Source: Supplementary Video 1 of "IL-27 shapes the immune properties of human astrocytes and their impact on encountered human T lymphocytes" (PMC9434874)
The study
The authors expose primary human fetal astrocytes to the cytokine IL-27, which is elevated in the central nervous system of multiple sclerosis patients, and test how the astrocytes respond and whether this affects activated human T lymphocytes placed in contact with them.

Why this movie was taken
It is the untreated-astrocyte condition of a live co-culture assay; a companion movie shows IL-27-treated astrocytes. Astrocytes are labelled with Orange CMRA (magenta). CD8 T lymphocytes from human blood, activated for 5 days with anti-CD3 and anti-CD28, are labelled with CFSE (green) and added at about 4 per astrocyte. Whether the T cell donor was a patient or a healthy control is not stated for this file. Single panel: three-dimensional spinning disc confocal view inside a box outline, stated as one picture per min for about 2 h; the printed clock runs from 0 to 124 min. Gridlines: 20 µm.

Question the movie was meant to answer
How do activated CD8 T lymphocytes behave over time when in contact with untreated astrocytes?

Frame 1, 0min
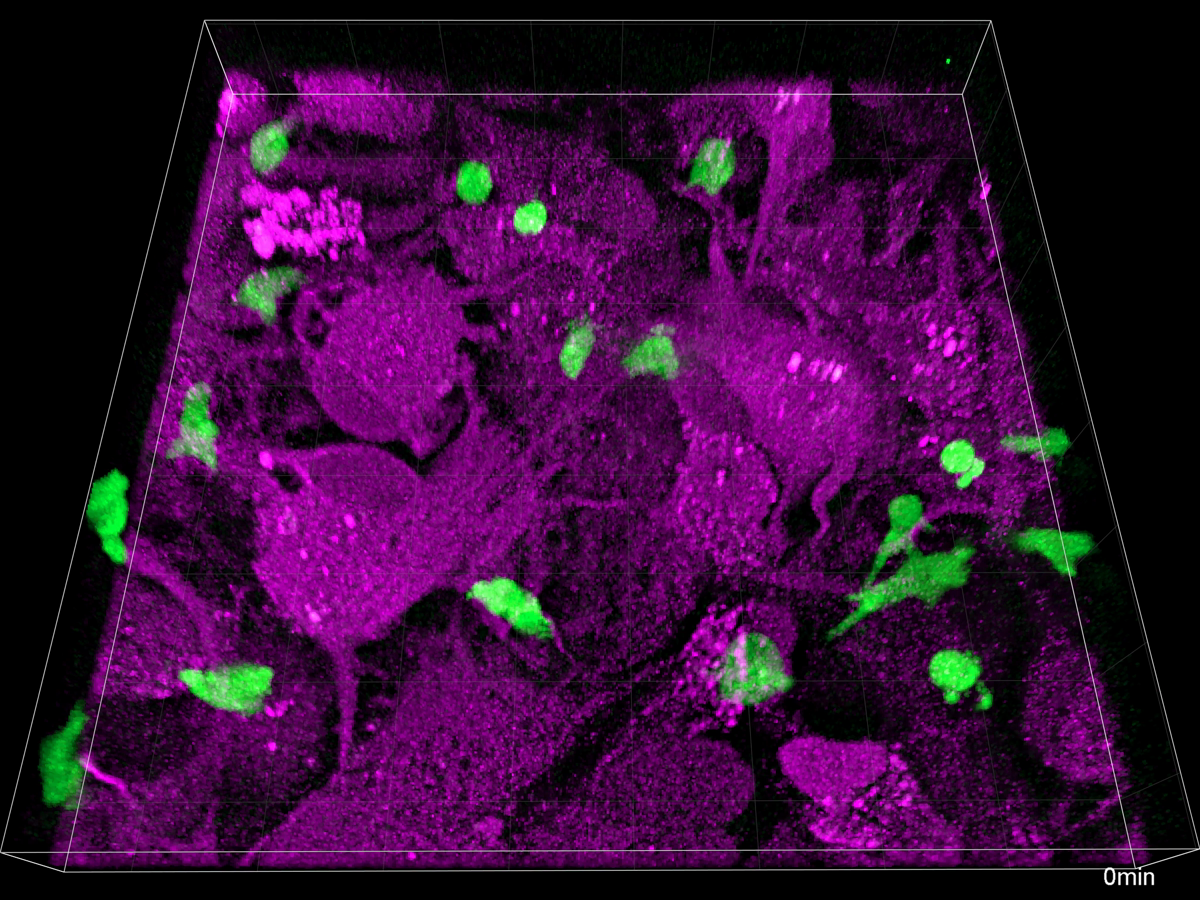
Fetal astrocytes, loaded with the cytoplasmic dye CMRA, form a nearly continuous carpet of broad, flat bodies and overlapping processes, and CFSE-labelled CD8 T cells lie scattered over and among them. Five days of anti-CD3/anti-CD28 turns resting CD8 cells into enlarged, motile blasts. In other settings such cells crawl by pushing actin out at a leading edge while myosin squeezes a trailing uropod, held to the substrate by integrins such as LFA-1 binding ICAM-1. Astrocytes can supply adhesion molecules and chemokines, so they could slow, hold or guide T cells; in multiple sclerosis this contact could shape how T cells move through tissue. The movie tests this without IL-27, giving the baseline.

The T cells are already engaged at clock zero. Many are polarised, with a broad body and narrow tail, and two neighbours stretch long extensions alongside one another, as adherent, probably crawling cells do. A few are compact, bright spheres, probably weakly attached; two carry small buds, which could be blebbing, early death or attached fragments. One T cell is interleaved with the signal of a granular astrocyte, suggesting close contact, though overlap in this projection cannot show engulfment. A single frame cannot distinguish crawling from anchored cells.

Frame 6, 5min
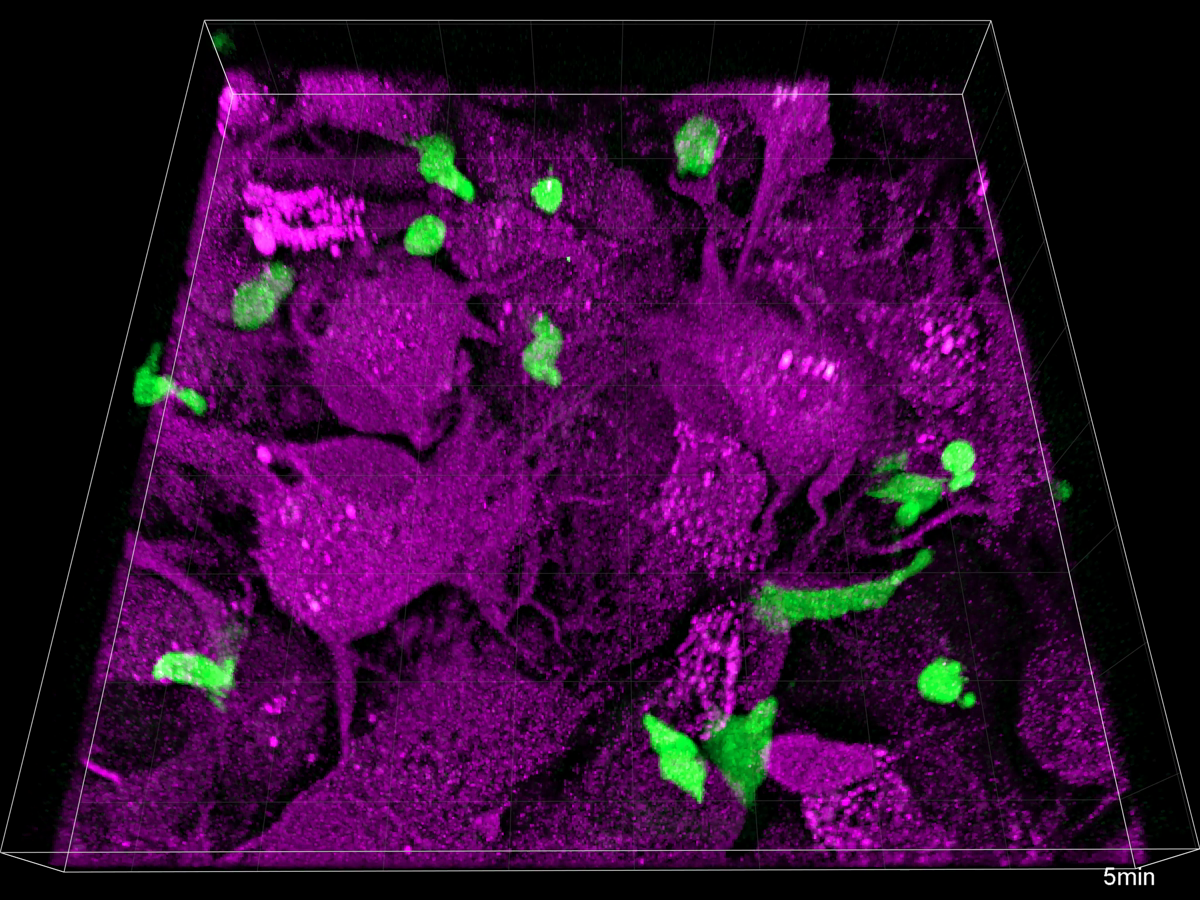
The activated CD8 T cells are crawling rapidly over an almost stationary astrocyte layer, so untreated astrocytes give them adhesion without generally arresting them. The T cell interleaved with the granular astrocyte apparently steps off its far side at 2 min, is back over it at 3 min and is off again by 4–5 min. Contact this reversible argues against engulfment, although the projection cannot tell whether the cell passes above or beneath; in earlier human CD8 T cell and astrocyte co-cultures, scanning cells did both (PMC8100528). A second T cell leaves the edge of the large branched astrocyte and travels about 39 µm to join it, roughly 8 µm/min, changing shape every minute. Another appears to cross the large central astrocyte within two minutes, though one-minute sampling leaves its identity uncertain.

Repeated reshaping fits actin-driven protrusion with myosin contraction. In the tangled pair, a narrow extension gives way to a broad end on the same side with a thin tail behind, suggesting that the body flowed into a leading protrusion, if this is the same cell.

Roundness does not always mean weak attachment, as I suggested: one rounded cell polarises and another advances while compact. The two budded spheres stay put, probably unhealthy or non-motile.

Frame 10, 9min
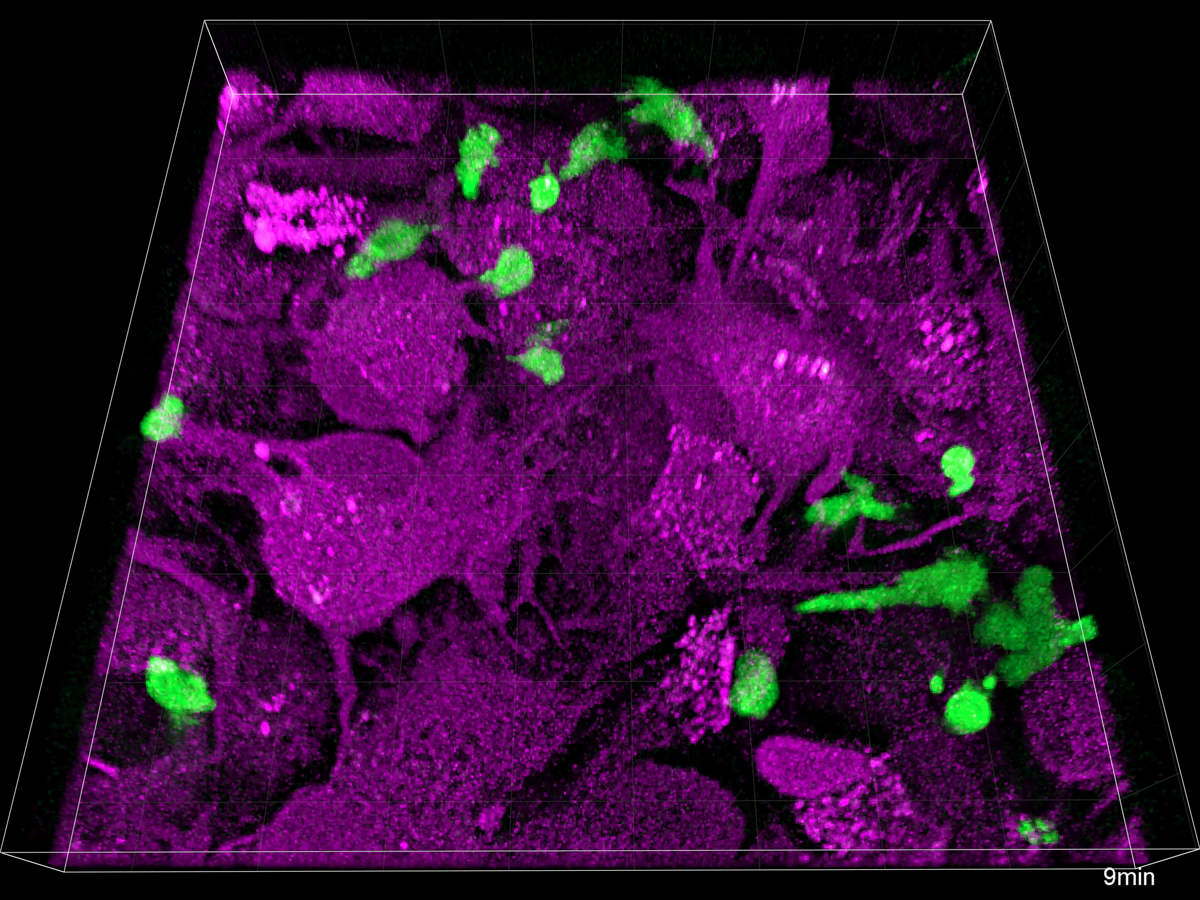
The CD8 T cells keep scanning the astrocyte layer, and one now reverses direction. The long T cell beside the granular astrocyte first spreads its broad end onto that astrocyte, branching there by 7 min. Within the next minute its bulk shifts to the opposite end, and by 9 min the former front is a thin trailing tail. Actin growth has probably switched ends, with myosin contraction following, perhaps after the front met an obstacle or lost its adhesion.

Contact is not always brief. One of the former pair stays around the granular astrocyte, stretching across it and then rounding up alongside, while its partner leaves. Another T cell moves off the small budded sphere and threads among astrocyte processes, and a large lobed cell enters nearby.

The other budded sphere drifts slightly while its buds change number and position, ending apparently separate from it. This favours active blebbing, possibly early apoptosis, over fixed attached fragments.

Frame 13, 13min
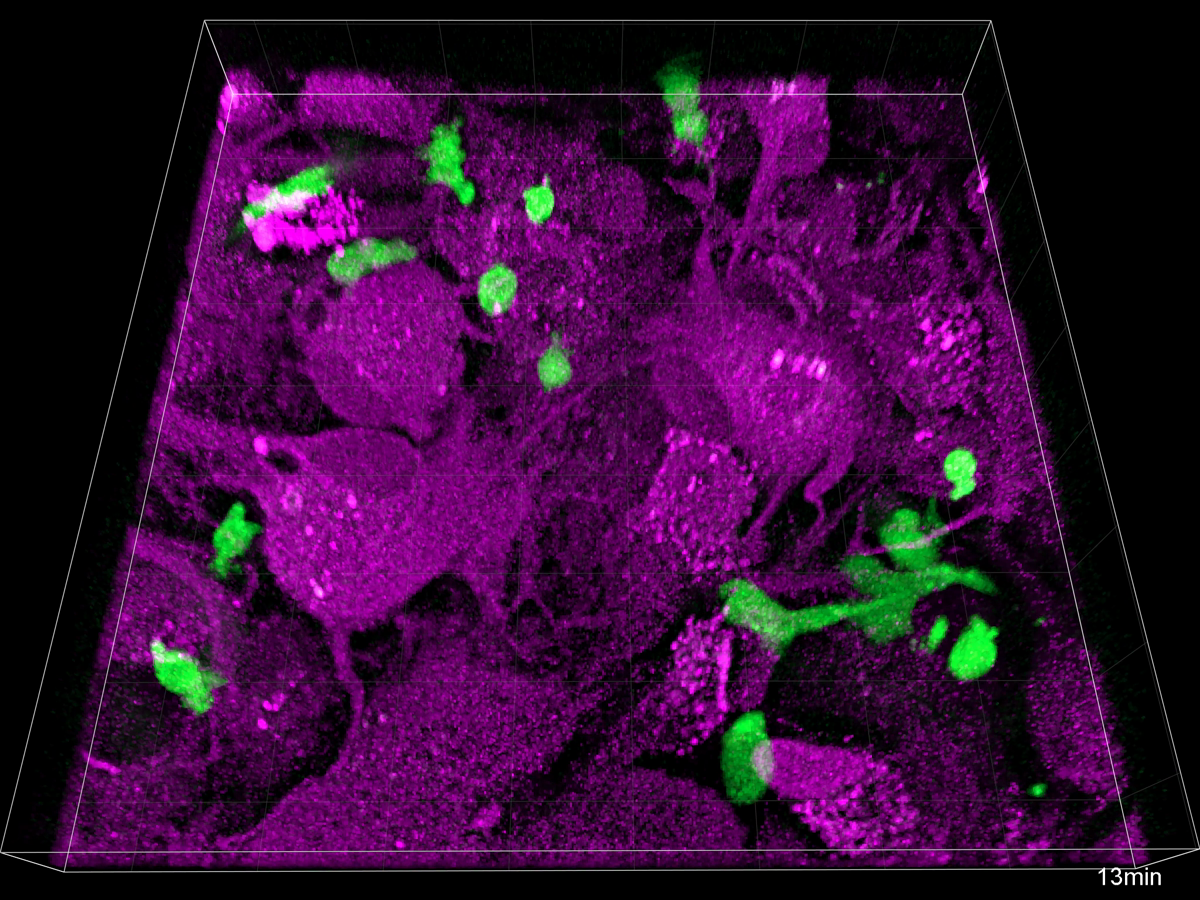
The CD8 T cells keep crawling among nearly stationary astrocytes, and the long cell's reversal proves temporary. Its thin end, which I called a trailing tail, swells again by 11 min and spreads on the granular astrocyte by 13 min, joined by a narrow bridge to the bulk behind. That end probably kept its adhesion while two competing actin fronts pulled the cell apart. The large lobed T cell has moved against it, so their outlines merge; this does not show fusion.

The T cell lingering beside the granular astrocyte now leaves, crosses about 10–15 µm and curves around the neighbouring oval astrocyte body, so its long contact was not arrest. Another touches the small budded sphere briefly, then continues beneath or along a thin astrocyte process.

Several rounded T cells barely move, one after retracting its extension, suggesting pausing. The larger budded sphere becomes irregular among elongated fragments, strengthening the case for blebbing or death.

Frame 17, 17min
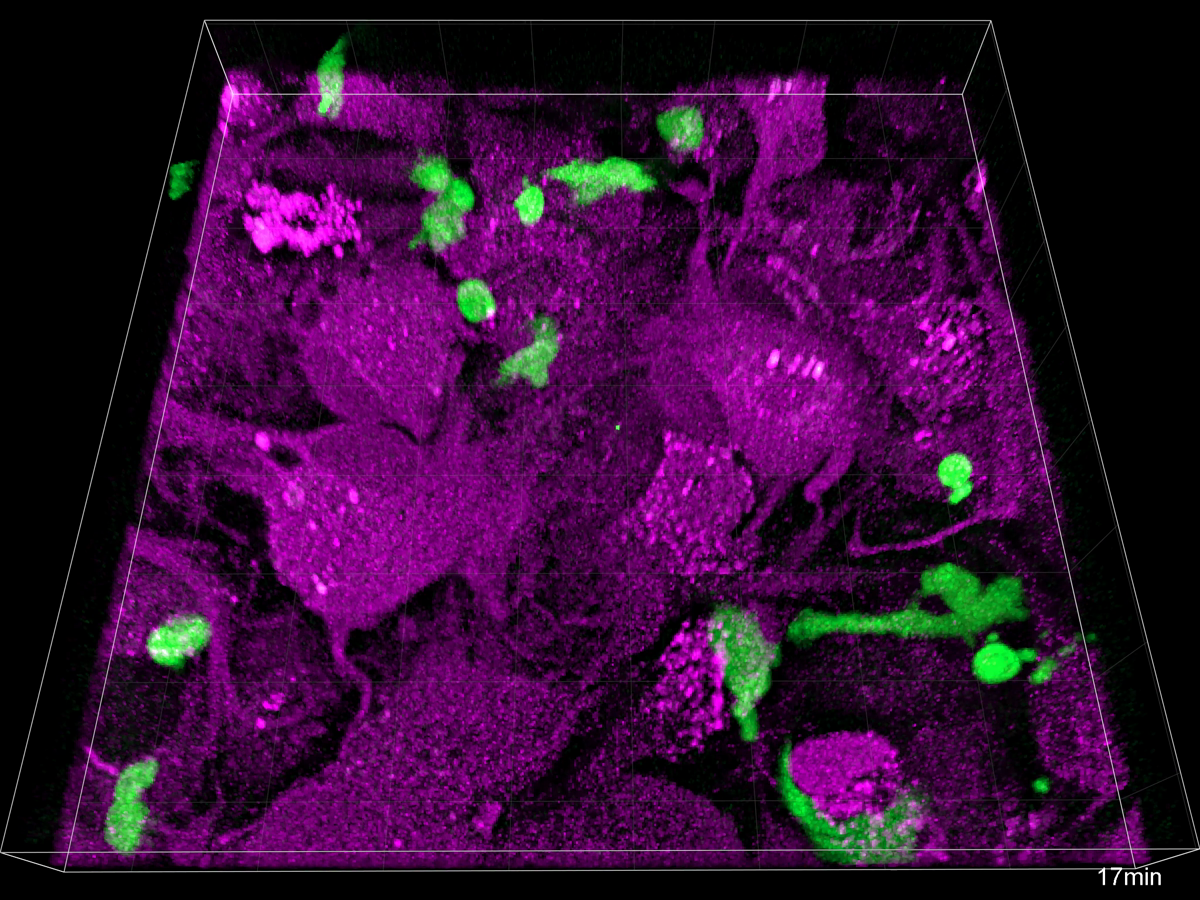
The CD8 T cells crowd together around the granular astrocyte and then separate again, so their merged outlines reflected contact, not fusion. The long cell's tug-of-war is settled: its end on that astrocyte lets go and becomes a slim tail while its bulk advances away, so the 9 min reversal won out after all. The lobed cell probably slides along it, then heads to the oval astrocyte, its broad front trailing a long uropod, and wraps around its far side by 17 min. The T cell already there probably moves back onto the granular astrocyte, though they could have swapped identities in the crowd. As the T cell squeezes past, the oval astrocyte turns rounder and its tip withdraws, perhaps pushed by the T cell or contracting itself.

The T cell near the thin process briefly touches the small budded sphere again, then probably joins the long cell's front. One rounded cell spreads and repolarises, supporting pausing. The larger budded sphere rounds up while its fragments spread.

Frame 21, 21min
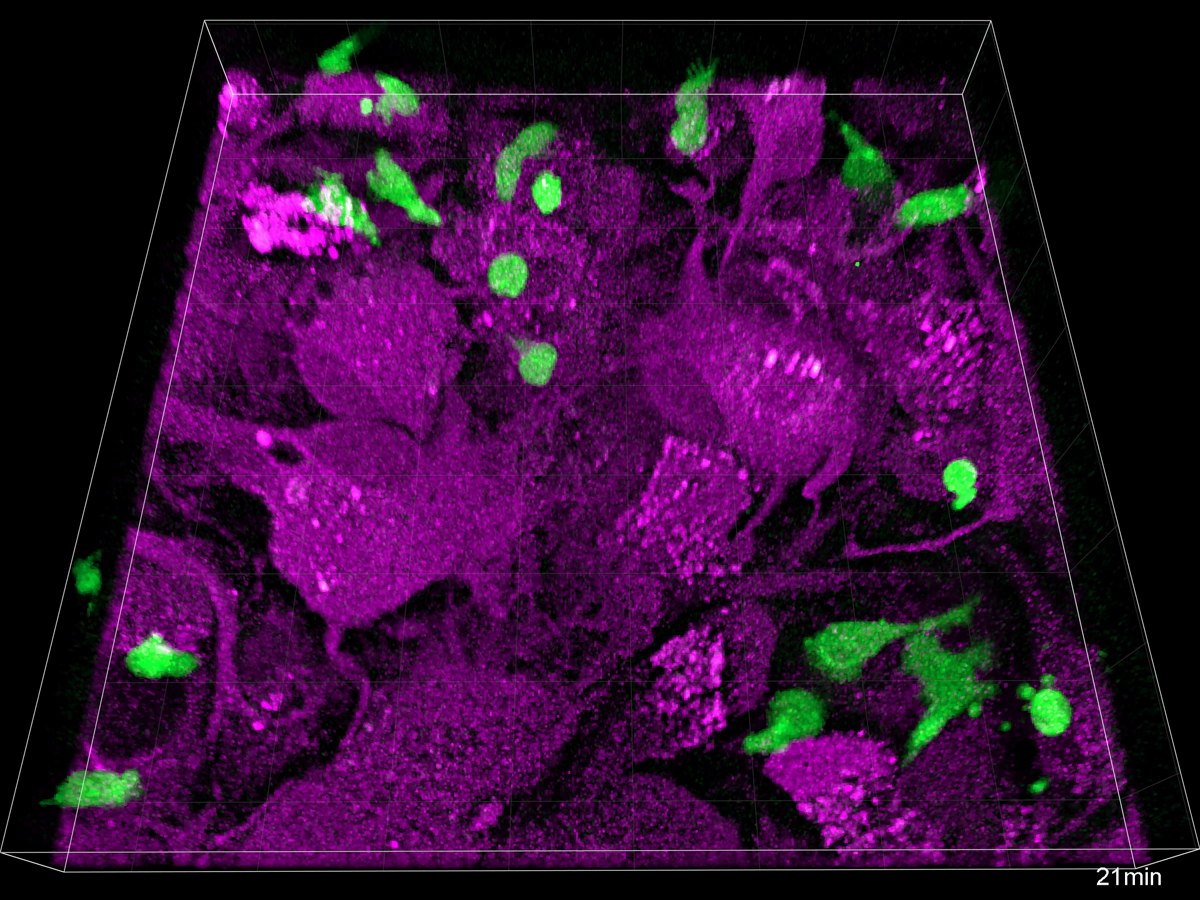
In the foreground, the CD8 T cells keep making astrocyte contacts that are intimate but short. The cell beside the granular astrocyte reaches the oval astrocyte by 19 min, spreads across it at 20 min with its tail still anchored at the edge, then pulls back beside it a minute later. That looks like probing, and again argues against engulfment. The lobed cell leaves the oval astrocyte's other side and advances with a branched front. The astrocyte's far tip shows again, so its earlier withdrawal may have been partly masking by the T cell.

The long cell's tug-of-war was not settled, as I had said: its companion leaves, it shortens, and by 21 min its bulk is back at the former tail end, so its polarity remains unstable.

Farther back, one T cell, if correctly followed, passes an astrocyte's narrow neck at about 20 µm/min, while several compact cells change shape but have hardly left their sites since early in the movie. Activated T cells on the same untreated layer therefore already differ between fast scanning and stable contact. The larger budded sphere extends and retracts a projection but keeps its CFSE, favouring blebbing without lysis.

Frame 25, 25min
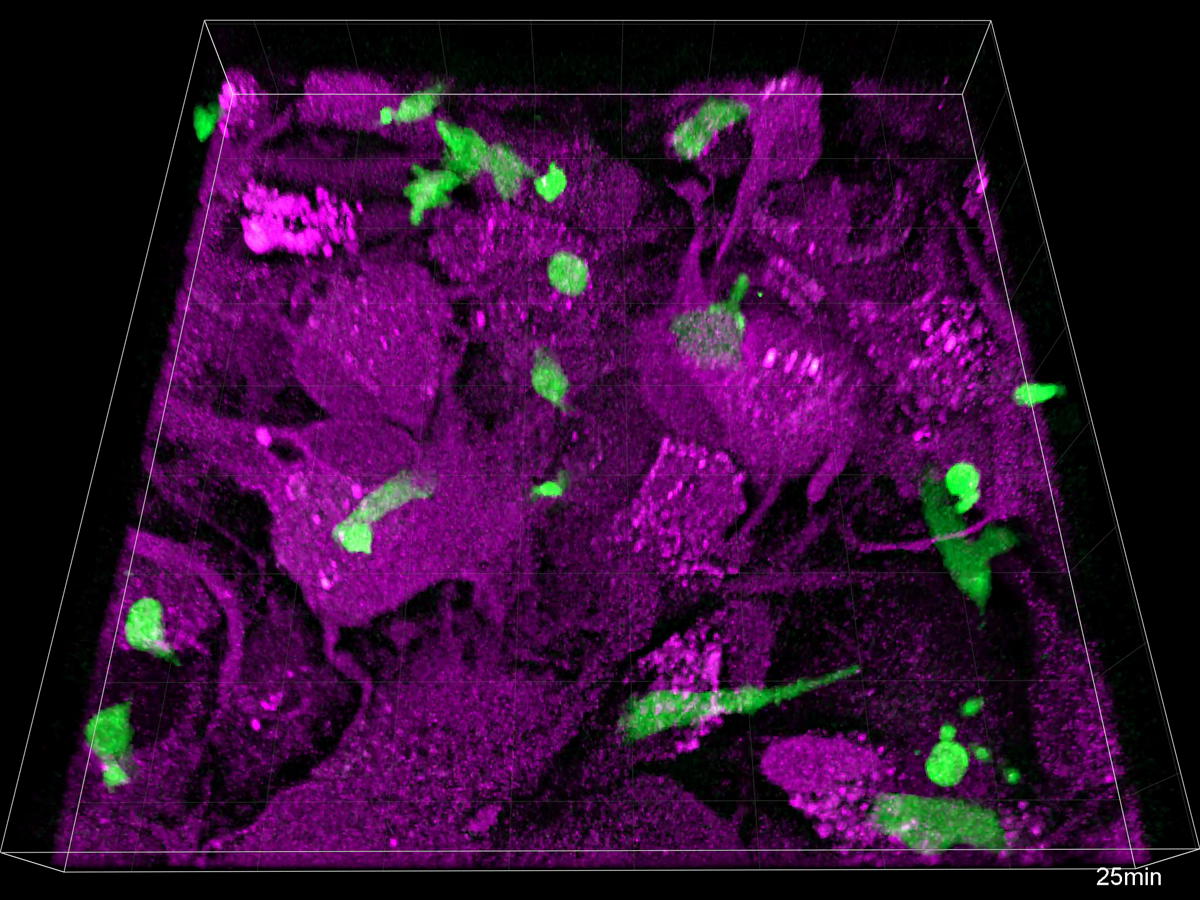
The CD8 T cells disperse from their cluster in three directions, and those moving still leave each astrocyte soon after touching it. The long cell, whose polarity I called unstable, now advances for four minutes, its body back over the granular astrocyte by 25 min and its thin tail stretched behind. The rear probably stays anchored while the front pulls. Its neighbour spreads across the oval astrocyte at 22–23 min, then leaves by the far side.

The branched cell reaches the thin astrocyte process and splits into two lobes around the small budded sphere, then one lobe shrinks. Competing actin fronts probably resolve this way when a cell meets an obstacle; the process crosses over it, so it likely passes underneath.

Farther back, a T cell travels quickly to the large central astrocyte, then slows and spreads there with its tail trailing. A bright and a dimmer T cell, or two parts of one, move together onto the large branched astrocyte, with a small CFSE body running ahead of them. The larger budded sphere drifts together with its fragments, so loose attachment is likelier than crawling.

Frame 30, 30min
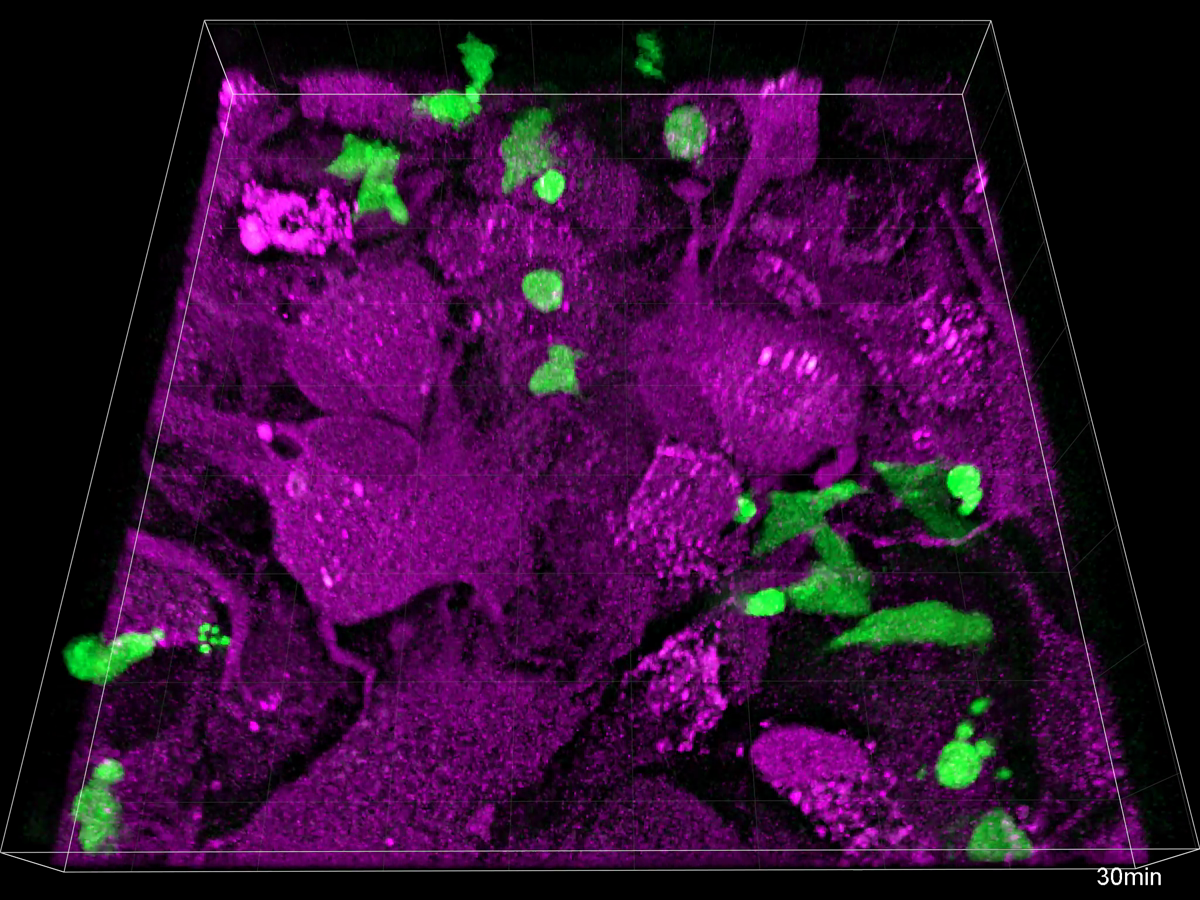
The CD8 T cells now converge in the gap below the large central astrocyte, mostly by crossing astrocytes without stopping. One sweeps over that astrocyte and off its edge by 28 min, meeting the branched cell; they overlap and then separate, so I cannot be sure which is which. Another leaves the large branched astrocyte and skirts the square granular one, covering roughly 75 µm in five minutes with a bright knob behind it, probably its uropod, an attached fragment or a small follower.

The long cell reverses again. Its tail tip swells at 27 min, its bulk flows there within a minute, and the old front thins, detaches and leaves the granular astrocyte. Its anchored tail therefore remained able to become a front.

Astrocyte bodies hold still, but the wavy processes hanging from the central astrocyte thicken and shorten; passing T cells may displace them, or the astrocyte may be retracting them. At the edge of the field, a T cell stays near one granular astrocyte while a cluster of CFSE beads separates from it, possibly shed from its rear or from blebbing. The compact cells farther back still barely travel.

